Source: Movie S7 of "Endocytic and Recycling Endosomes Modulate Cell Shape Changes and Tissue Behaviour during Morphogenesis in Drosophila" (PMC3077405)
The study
Dorsal closure is the late embryonic process in which a gap in the dorsal epidermis, filled by a second epithelium called the amnioserosa, is closed. The authors express dominant negative Rab5 (to block endocytosis) or Rab11 (to block recycling) in one or both tissues and examine cells and tissues.

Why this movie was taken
It is the live recording of Rab11DN expressed in the epidermis with the engrailed driver (enGAL4), that is, in stripes alternating with non-expressing cells. The driver is leaky in some amnioserosa cells. Single greyscale panel of a living embryo, filmed from stage 13. Ubiquitous DE-CadherinGFP marks apical cell outlines. The matching figure says HistoneYFP marks the Rab11DN-expressing cells; the movie caption does not mention it, so its presence here is likely but not certain. Confocal imaging at 24°C, about 50 z-sections 1 µm apart, every 2 min; printed clock 0 to 184 min. Scale bar 50 µm.

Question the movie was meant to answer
How do the cells of the epidermis and the amnioserosa behave over time when Rab11 is blocked in epidermal stripes?

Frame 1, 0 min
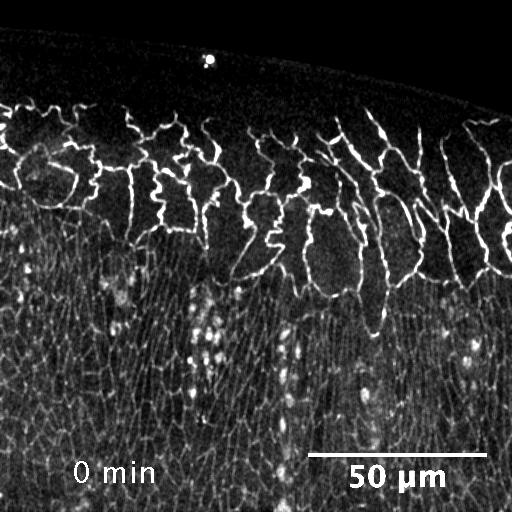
The embryo is in dorsal closure: the epidermis is drawn dorsally over the amnioserosa, the large-celled sheet filling the gap. In wild type, amnioserosa cells pulse, contract apically and drop out, while the dorsal-most epidermal cells elongate, assemble an actomyosin cable along their leading edge and zip to the opposite flank. These forces pass through DE-Cadherin junctions, which cells renew by endocytosing cadherin and returning part of it through Rab11 recycling endosomes. Rab11DN in engrailed stripes tests whether epidermal cells can hold and reshape their junctions without that return route, with non-expressing neighbours as internal controls.

At the start, closure is still early on the one flank in view. Amnioserosa cells remain broad, with strong DE-Cadherin outlines, many of them wavy, suggesting slack junctions. Epidermal cells near the margin are already narrow and dorsoventrally elongated, whereas more ventral cells are more polygonal. Bright bodies cluster in roughly dorsoventral bands, probably HistoneYFP nuclei marking Rab11DN cells, although cadherin-containing compartments could contribute. In the clearest band, cell outlines are faint and broken up to the amnioserosa boundary, consistent with depleted junctional cadherin. The front is already uneven, with one amnioserosa cell projecting deep into the epidermis, so the stripes may not be advancing evenly with their neighbours.

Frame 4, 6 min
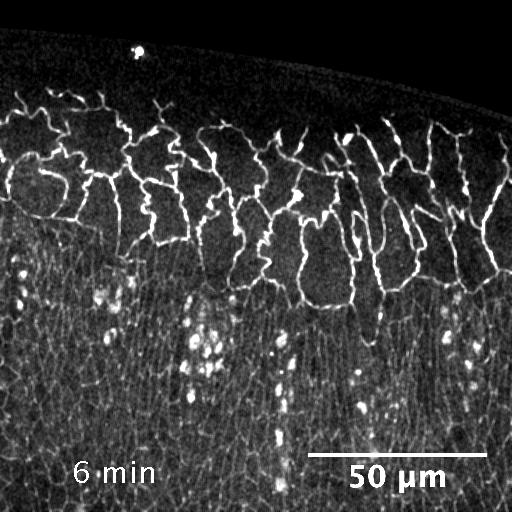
Over these six minutes the amnioserosa cells change shape without visibly closing the gap. Next to the strongest presumed Rab11DN stripe, one cell narrows at its base as its oblique border swings upright, while its folded opposite border partly straightens and the neighbour beyond it widens. Such exchange fits the asynchronous actomyosin pulsing known in this tissue, with slack junctions taking up shape changes, though the interval is too short to show a full cycle.

The epidermal front makes no clear net advance once the embryo's slight shift is discounted. The cell projecting into the epidermis remains embedded, but DE-Cadherin around its tip fades progressively and breaks up. It may be losing junctional cadherin where it abuts the epidermis, or the tip may be sinking below its neighbours.

The bright bodies keep their arrangement as discrete ovals, favouring HistoneYFP nuclei. Their brightening, with epidermal outlines blurring broadly, probably reflects imaging depth, not rising expression.

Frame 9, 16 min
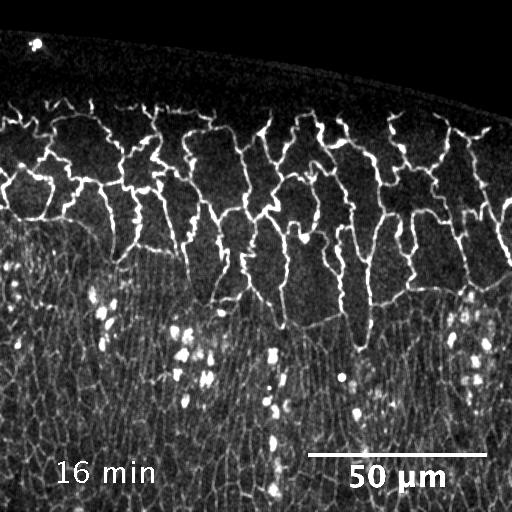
The amnioserosa cells keep pulsing, trading apical area without visibly advancing closure. Dorsal to the epidermal boundary, one cell swells by 8-12 min and then tapers, while its larger neighbour narrows and re-expands, so their shared border swings back and forth. Another cell near the strongest stripe widens, narrows, bulges toward the epidermis at 14 min and flattens again. Actomyosin contractions probably drive these reversals. In wild type they take a few minutes, so two-minute sampling cannot give a reliable period.

The front makes no clear dorsal advance beyond the embryo's drift. The amnioserosa cell projecting into the epidermis stays embedded, but DE-Cadherin around its tip is again bright and continuous. The earlier fading was therefore temporary, probably from the tip leaving focus, not lasting junction loss.

By contrast, the amnioserosa boundary facing the strongest presumed Rab11DN stripe stays faint throughout, even as epidermal outlines elsewhere sharpen. That favours locally reduced junctional cadherin, though a junction tilted below the surface could look similar.

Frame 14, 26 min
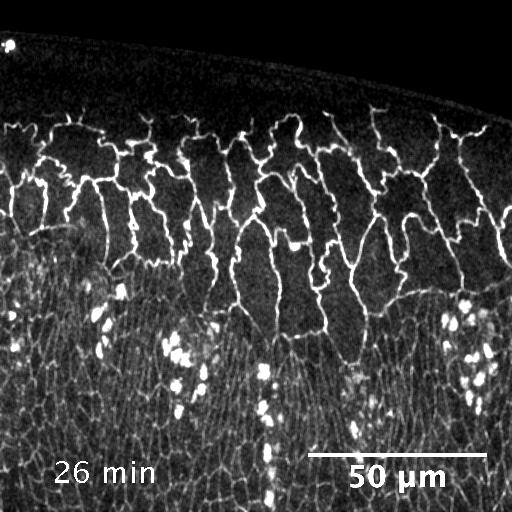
The amnioserosa cells are still redistributing apical area instead of shrinking together, and the gap has not visibly closed. The cell wedged into the epidermis broadens from a narrow finger into a wide-necked wedge as its neighbour on the side of the strongest stripe narrows. This probably reflects contraction of the neighbour, relaxation of the wedged cell, or both. Its expanding outline argues that most of the cell is still at the surface, not dropping out.

Nearer that stripe, another cell narrows in its dorsal half, crumpling its short dorsal border, while the adjoining elongated cell widens. It is too soon to call this a ratcheted, lasting contraction.

The epidermal front gives ground in mid-field, sliding about 4 µm ventrally with the wedge tip and nearby nuclei. Tissue or embryo movement explains part of this, but the dorsal ends of the amnioserosa cells follow by only 0–2 µm, so the row abutting the epidermis is being stretched dorsoventrally by about 2–4 µm. Part of the amnioserosa boundary facing the strongest presumed Rab11DN stripe remains faint, so low junctional cadherin remains plausible there, but no junction visibly tears.

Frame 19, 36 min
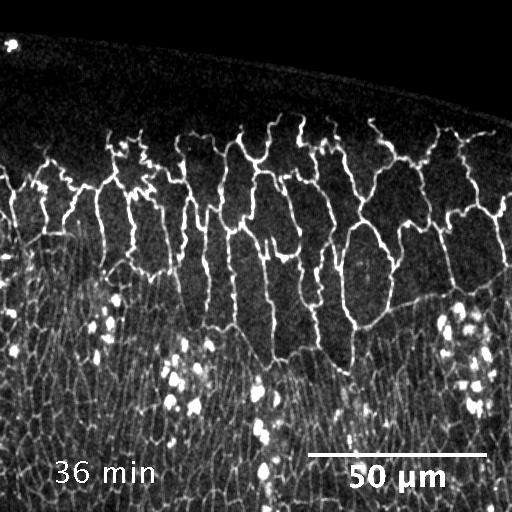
The middle of the epidermal front gives ground instead of closing. Amnioserosa cells beside the wedged cell lengthen dorsoventrally as their ventral ends move several micrometres ventrally together with nearby epidermal nuclei. Their dorsal ends shift less, and wavy borders straighten, suggesting that slack is being taken up as the cells stretch. The front toward one end of the field barely moves, so whole-embryo rolling alone is unlikely. Weak local epidermal pull could explain this, but so could amnioserosa relaxation. The wedge narrows modestly and protrudes less because its neighbours' edges catch up, so its earlier broadening was transient.

Farther dorsally, a small, crumpled cell expands into a smooth polygon while its elongated neighbour narrows and folds its dorsal border. This again fits a reversible pulse rather than ratcheted contraction. The persistently faint boundary beside the presumed Rab11DN stripe remains faint but shows no visible tear.

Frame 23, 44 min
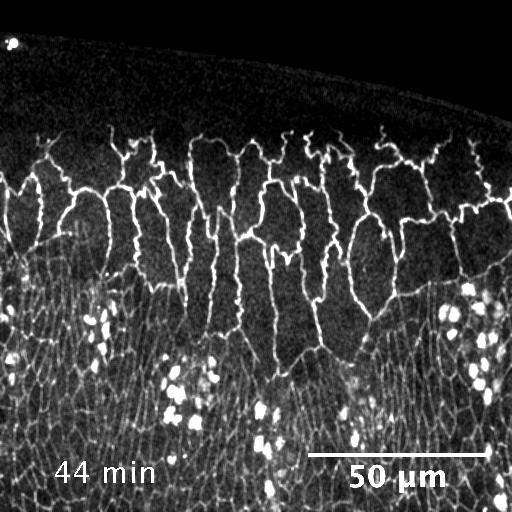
The amnioserosa is still trading area between cells without closing the gap. The wedged cell steadily widens at its neck, from about 10 to 14 µm, while its large oval neighbour tapers almost to a point where it meets the epidermis. Their shared junction swings from steep to oblique, probably because the neighbour's ventral end contracts while the wedged cell relaxes.

The front shifts dorsally beside these cells and ventrally nearer the middle of the field, but most amnioserosa cells move with it and keep much the same length. This looks mainly like tissue or embryo tilt, without the stretching seen in the previous interval.

DE-Cadherin around the wedged cell's tip becomes weak and patchy again. Its earlier recovery favours the tip dipping out of focus over junction loss. The boundary facing the central presumed Rab11DN stripe fades further, yet beside another strongly marked stripe it stays continuous. Cadherin depletion is therefore not uniform across stripes, if it explains the fading at all.

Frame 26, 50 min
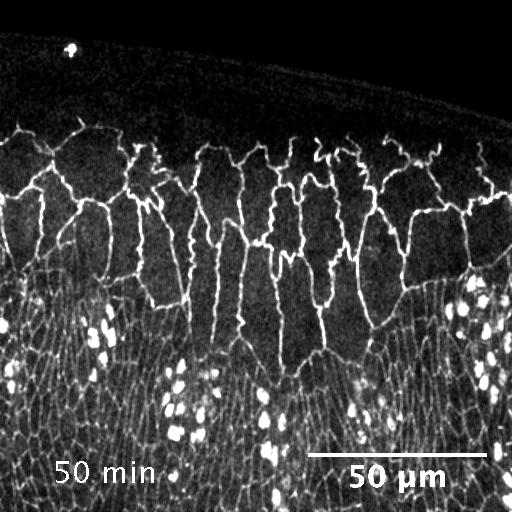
The amnioserosa cells exchange area rather than ratcheting shut. The oval neighbour of the wedged cell rebroadens, its contact with the epidermis lengthening steadily from about 9 to 14 µm, so its earlier taper was not a lasting contraction. Farther toward mid-field, a rounded cell narrows, mostly in the last two minutes, while its neighbour widens to roughly match. This is probably another actomyosin pulse passing area across a shared junction.

The front still does not close evenly. Near one strongly marked stripe, it and the adjoining cells shift dorsally together, suggesting tilt. In contrast, a cell nearer the opposite end lengthens about 3 µm as its ventral edge recedes with the nearby epidermal nuclei. This again suggests local stretching, through amnioserosa relaxation or weak epidermal pull.

DE-Cadherin around the wedge tip is thin but more continuous again, supporting a focus effect. The central stripe boundary remains faint, without a visible tear.

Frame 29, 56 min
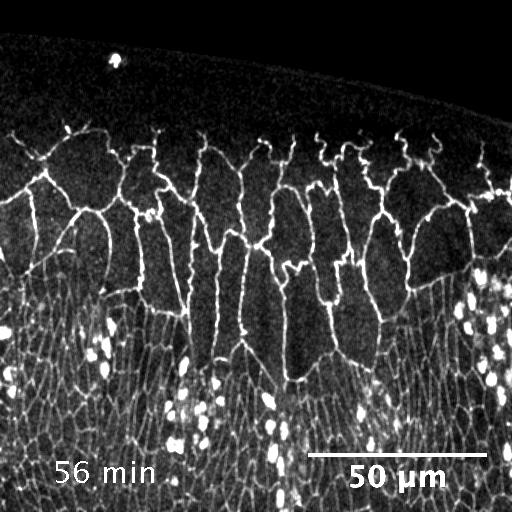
The amnioserosa's contractions are still proving reversible. A mid-dorsal cell, apparently the one that had narrowed by 50 min, stays narrow until 54 min, then widens from about 8 to 11 µm by 56 min as its neighbour narrows. A crumpled cell nearer one end of the field also opens abruptly and its borders smooth, probably as actomyosin tension relaxes.

The oval neighbour of the wedged cell reverses again: its epidermal contact shortens from about 14 to 12 µm and its ventral end withdraws slightly, making the cell about 3 µm shorter. Contraction of this cell probably explains that better than epidermal advance, since the front beside it shifts slightly ventrally with nearby nuclei.

DE-Cadherin now clearly outlines the wedge tip, further supporting a focus effect. Beside the central presumed Rab11DN stripe, part of the faint boundary reappears as a curved line while the adjoining part stays weak, so tilt or depth probably contributes there alongside any cadherin depletion.

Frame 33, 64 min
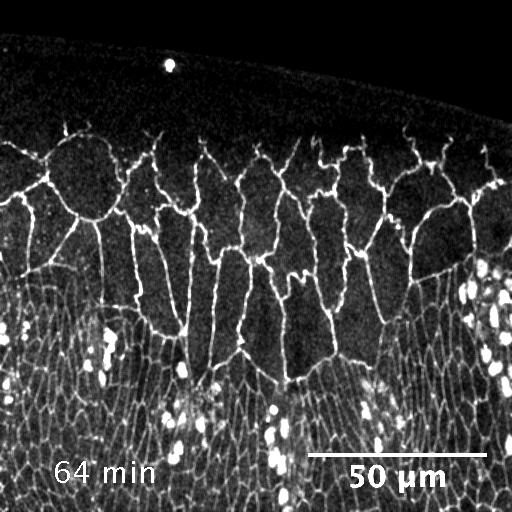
Beside the central presumed Rab11DN stripe, the amnioserosa–epidermis boundary comes under more even tension or into clearer view. Its small hook opens steadily from 56 to 64 min into a straight, oblique, DE-Cadherin-rich line that reaches closer to the stripe. The earlier faintness here therefore cannot all be lasting cadherin loss, although the contact directly over the stripe remains weak. The front now peaks between this stripe and the next marked group and dips at both. This fits weaker advance by Rab11DN cells, but the pattern is not repeated at every stripe.

The steady mid-field retreat now levels off. Since 8 min the front there has receded about 17–23 µm while the dorsal ends of the amnioserosa row abutting it followed by 11–15 µm, and one junction beside the central stripe stretched from about 22 to 34 µm. The epidermis toward one end has instead risen by several micrometres, so rotation or tilt contributes, but the stretched cells show that the epidermis is not following the amnioserosa dorsally here.

Two mid-field amnioserosa cells now shorten by about 3–4 µm, as their dorsal ends move ventrally while their epidermal ends stay nearly still, probably through contraction that may yet reverse. The gap has not closed, and no junction visibly tears.

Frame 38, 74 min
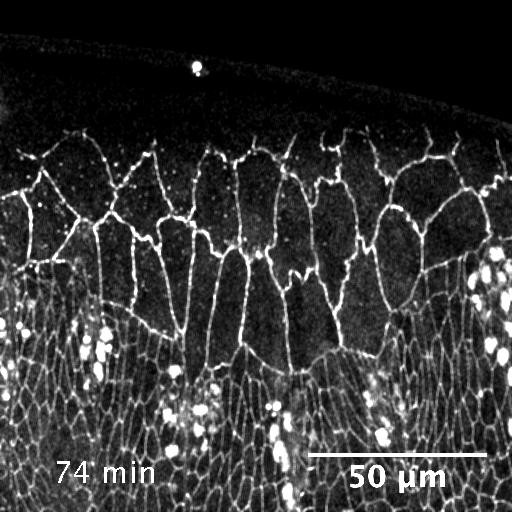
The amnioserosa keeps passing apical area between cells without clearly closing the gap. Beside the marked group farthest from the wedged cell, an oval cell's crumpled dorsal border smooths into an arch within two minutes and stays taut, probably because its apex relaxes and takes up junctional slack. More dorsally, a cell widens steadily after 68 min, from about 10 to 13 µm, while the cell beside it narrows, suggesting another pulse.

The front straightens near one end of the field: an amnioserosa cell's rounded ventral bulge flattens into an oblique edge, mostly by the last frame, consistent with rising local tension. Elsewhere the front rises about 3 µm, but epidermal nuclei and amnioserosa cells move with it, so tilt explains most of that.

The step beside another marked group now shows continuous DE-Cadherin, so depth again contributed to apparent gaps. Sharper puncta across the amnioserosa may be cadherin-containing vesicles, but focus could also reveal them, so they cannot yet be attributed to leaky Rab11DN.

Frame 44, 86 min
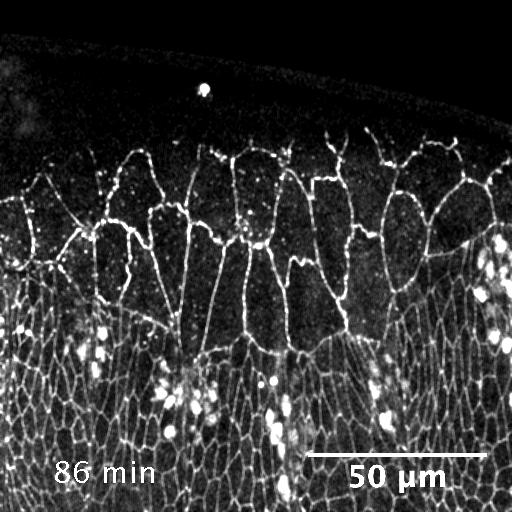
The epidermis regains some of the ground it lost, and the amnioserosa between it and the dorsal rows shortens. In mid-field the front moves about 4–6 µm dorsally, mostly after 76 min, with the epidermal nuclei. The junctions abutting the epidermis shorten by only about 1–3 µm, because their dorsal ends also rise by 2–3 µm, so the more dorsal row, whose far ends barely move, takes up much of the change. Amnioserosa contraction and epidermal advance probably combine here, but foreshortening by tilt could contribute and the cells beside the central stripe are still far longer than at the start.

The dip at the marked stripe just beyond the central one shallows most, so that stripe does not simply lag and poor advance is not uniform among presumed Rab11DN stripes. The notch at the central stripe persists, with a weak boundary. The wedged cell's oval neighbour tapers again, its epidermal contact shortening by about 2 µm and its side junction buckling, as expected if contraction creates slack.

Cytoplasmic puncta become denser, strikingly in one distal cell beside sparser neighbours. This makes cadherin-bearing endosomes and leaky Rab11DN more plausible, though wild-type amnioserosa cells also carry DE-Cadherin vesicles (PMC2763285) and depth may still contribute.

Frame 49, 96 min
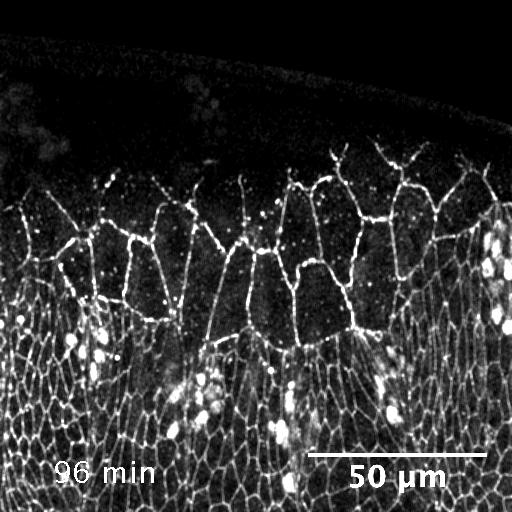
The amnioserosa row abutting the epidermis shortens further beside the central presumed Rab11DN stripe. One long junction between two cells falls from about 34 to 29 µm, as its epidermal end rises and its dorsal end drops. It was only about 24 µm long at 16 min, so this is recovery from the earlier stretch, not yet net contraction; a junction farther from the stripe, down from about 22 to 20 µm, is now shorter than at the start. The stripe's nuclei hardly move, so amnioserosa contraction, with stretching of the front epidermal cells, is a better guess than bulk epidermal advance. Tilt could still foreshorten these cells. The notch shallows, but its boundary over the stripe remains weak.

Contraction is not uniform: one mid-field cell opens its crumpled dorsal border into a smooth arch after 90 min as the cell dorsal to it shortens. The oval neighbour's buckled junction also straightens, so that slack was temporary.

Epidermal outlines beside the central stripe blur from about 90 min, possibly as the tissue dips. More dorsal amnioserosa outlines vanish abruptly at 96 min, along with much of that region, indicating lost imaging depth rather than cells dropping out.

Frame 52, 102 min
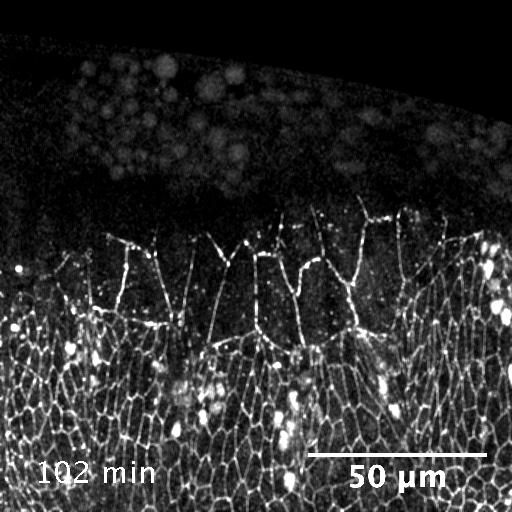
The shortening of the amnioserosa row abutting the epidermis beside the central presumed Rab11DN stripe holds without clearly deepening. The long junction that had shortened to about 29 µm stays near 28 µm, instead of rebounding like the earlier pulses. This fits a more lasting contraction, though it mainly undoes the earlier stretch and foreshortening by tilt is not excluded, especially as the row's dorsal ends and the front toward that side shift ventrally together.

Between this stripe and the marked group beyond it, one amnioserosa cell's rounded ventral bulge flattens and its epidermal contact widens by about 2 µm, probably as tension straightens the interface.

Epidermal outlines here sharpen again, so their earlier blurring was a reversible depth change. The boundary over the central stripe nevertheless remains poorly resolved, which supports a local cadherin deficit or a recessed junction; the notch persists. More dorsal amnioserosa outlines disappear while round bodies, probably underlying yolk granules, come into view, so the narrowing visible sheet cannot be read as closure.

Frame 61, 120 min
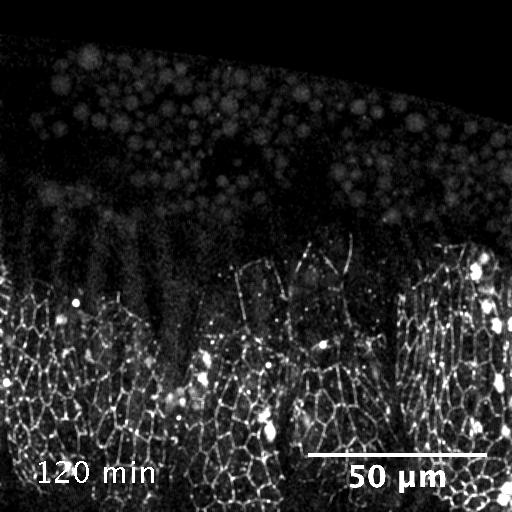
The epidermis now breaks up into segment-like blocks along the presumed Rab11DN stripes. Near the stripe beyond mid-field, a dark cleft opens by 108 min and runs ventrally through previously continuous cells. Its marked nuclei fade from view while a straight, DE-Cadherin-rich rim appears opposite. The flanks barely separate, so the Rab11DN cells are more likely sinking into a groove than tearing apart. The central notch deepens into a V reaching roughly 20 µm below the neighbouring front, with nuclei still at its base; there, local detachment is harder to exclude. This supports a recessed junction as part of that boundary's earlier weakness. Segmental grooves occur normally, but impaired recycling may exaggerate them.

Several front epidermal cells between clefts look shorter and broader, perhaps from lost dorsoventral tension, though folding could foreshorten them. Amnioserosa outlines dim and disappear, first toward one end. The sheet may be sinking or losing junctional cadherin; closure does not visibly advance.

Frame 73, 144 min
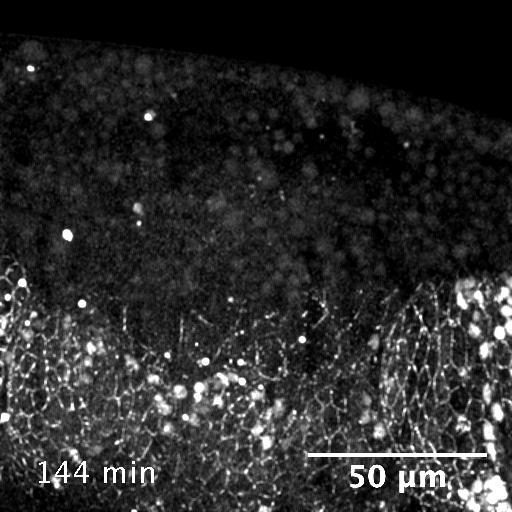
The last visible amnioserosa cells collapse onto the epidermis and lose coherence as a sheet, so closure is reversing on this flank. Dorsal to the middle blocks their outlines stay readable until about 132 min, but their dorsal borders sink toward the front faster than the front withdraws. One cell shortens from about 18 to 12 µm and its larger neighbour by roughly a third. They may be recoiling after losing their dorsal anchorage, contracting, or curling from view. Their DE-Cadherin breaks into fragments and puncta by 140 min, while neighbouring epidermal junctions stay sharp. Apices are still several micrometres wide, so junction failure or cell death remains likelier than orderly ingression. In the block near the far stripe the front withdraws by about 9–10 µm, as expected if the dorsal attachment is failing, though rolling may add to this, and one block's squared corner becomes rounded.

Several bright bodies appear over the yolk; one drifts dorsally about 15 µm, perhaps a detached cell or nucleus.

At 142 min deeper tissue abruptly returns to view. Marked nuclei fill the central notch and line the clefts, so presumed Rab11DN cells lie in grooves and have not simply disappeared. Short amnioserosa junctions also reappear beside and dorsal to the notch, so part of that tissue's apparent loss was lost depth, but they form broken strands, not a sheet.

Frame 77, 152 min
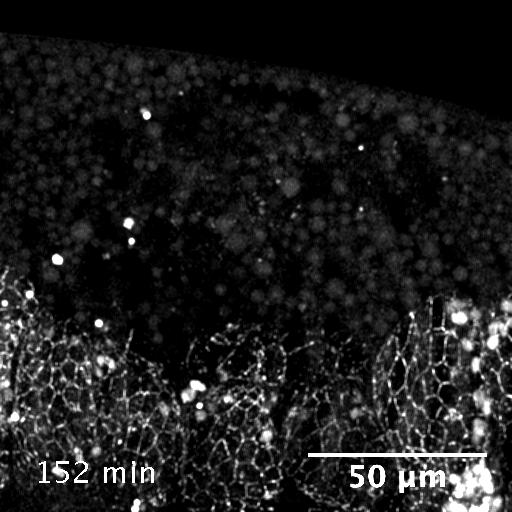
The epidermis keeps shortening toward its lateral attachment as the dorsal side fails. In the block near the far stripe, the front recedes about 4 µm while a textured, bright body further ventrally shifts 2–3 µm dorsally. A cross-junction between front cells approaches that body, from about 27 to 23.5 µm, and a marked nucleus near the front does the same, from about 32 at 146 min to 26 µm. Rolling would carry both landmarks the same way, so the block is shortening dorsoventrally. Several cells between them look rounder, consistent with recoil after lost dorsal tension, though inward curling could also foreshorten the block. Its cleft-side corner slopes away further than the rest.

The last amnioserosa fragments dorsal to the middle blocks draw ventrally by about 5 µm toward the front, and long strands give way to smaller, ragged loops. Some cell-cell contacts therefore persist in tissue that is collapsing onto the epidermis. One bright body further dorsal stays put while others drift, probably carried by moving yolk. Yolk granules stand out across the gap, with no coherent sheet above them.

Between 148 and 152 min most marked nuclei at the central notch vanish again and the neighbouring cleft darkens as epidermal outlines sharpen. This shallower view again supports presumed Rab11DN cells lying in grooves; detachment of some remains possible.

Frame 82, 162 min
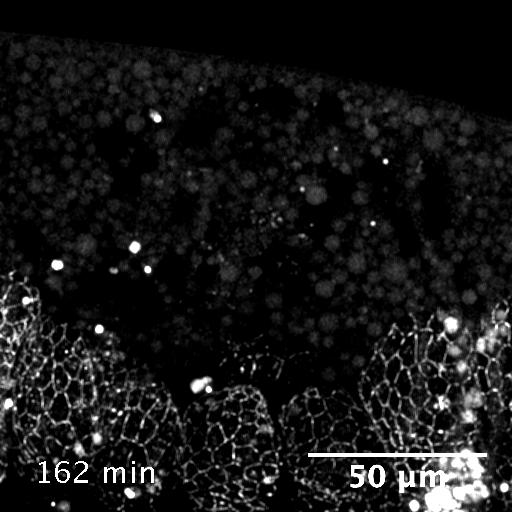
The epidermal blocks are settling into separate rounded lobes while the last amnioserosa junctions disintegrate, as expected once the epidermis loses dorsal tension. In the block beyond the wedged cell's former position, the front recedes steadily by about 4–5 µm as its textured ventral body moves about 3 µm dorsally. Narrow front cells there become shorter, rounder polygons, supporting dorsoventral recoil, though folding may still contribute. The block also shifts about 3 µm toward its neighbour.

The two middle blocks now end in smooth domes with nearly continuous DE-Cadherin outlines. Shallower focus probably sharpens these edges, but junctions within the blocks clearly persist as the large amnioserosa arcs dorsal to them break into sparse fragments. Junction failure is therefore not general. Bright bodies remain at the mouth of the central notch, and the clefts persist; these may be detached Rab11DN cells, but attachment below is unresolved. Bodies over the yolk drift different distances, arguing against an intact covering sheet.

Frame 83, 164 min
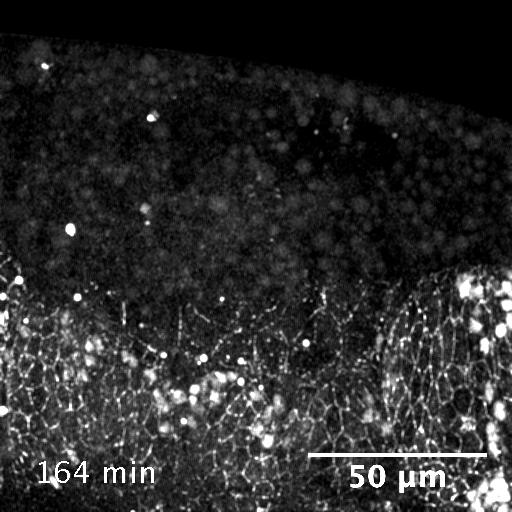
Nothing new can be read from the tissues here. The image labelled 164 min is the same image as at 142 min, down to every yolk granule, bright body and junction, with only the printed clock changed. The epidermis has not rebuilt its long, narrow front cells in two minutes, the marked nuclei have not returned to the grooves, and the amnioserosa has not re-formed its broken strands: this is the deeper view from 142 min shown again.

The latest real state of the embryo is therefore that at 162 min, with separate rounded epidermal lobes, only sparse amnioserosa fragments above them and an open gap. The contrast between 162 and 164 min cannot be used to argue for or against epidermal recoil, because it compares a later view with an earlier one. The recoil rests instead on landmarks drawing together between 142 and 162 min.

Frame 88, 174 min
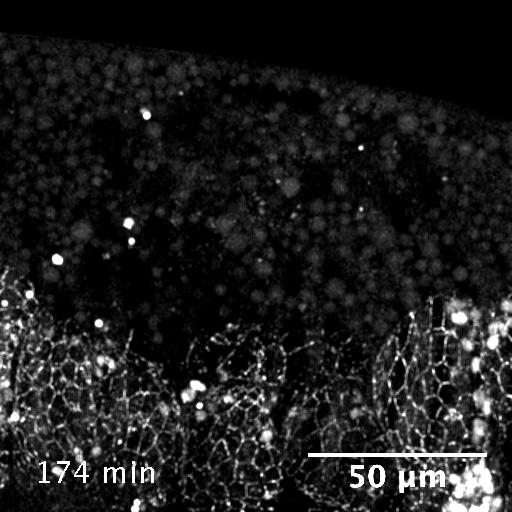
The apparent second collapse of the amnioserosa and second shortening of the epidermis are not new events. The images labelled 166 to 174 min repeat those of 144 to 152 min in the same order, so the amnioserosa strands drawing toward the front, the cross-junction approaching the textured body and the marked nuclei leaving the central notch are the same changes already seen then.

The repeat does not strengthen the case for recoil, since it is one observation shown twice. It also says nothing about whether the last amnioserosa contacts survive beyond 162 min, or whether the bright bodies at the mouth of the notch are detached Rab11DN cells.

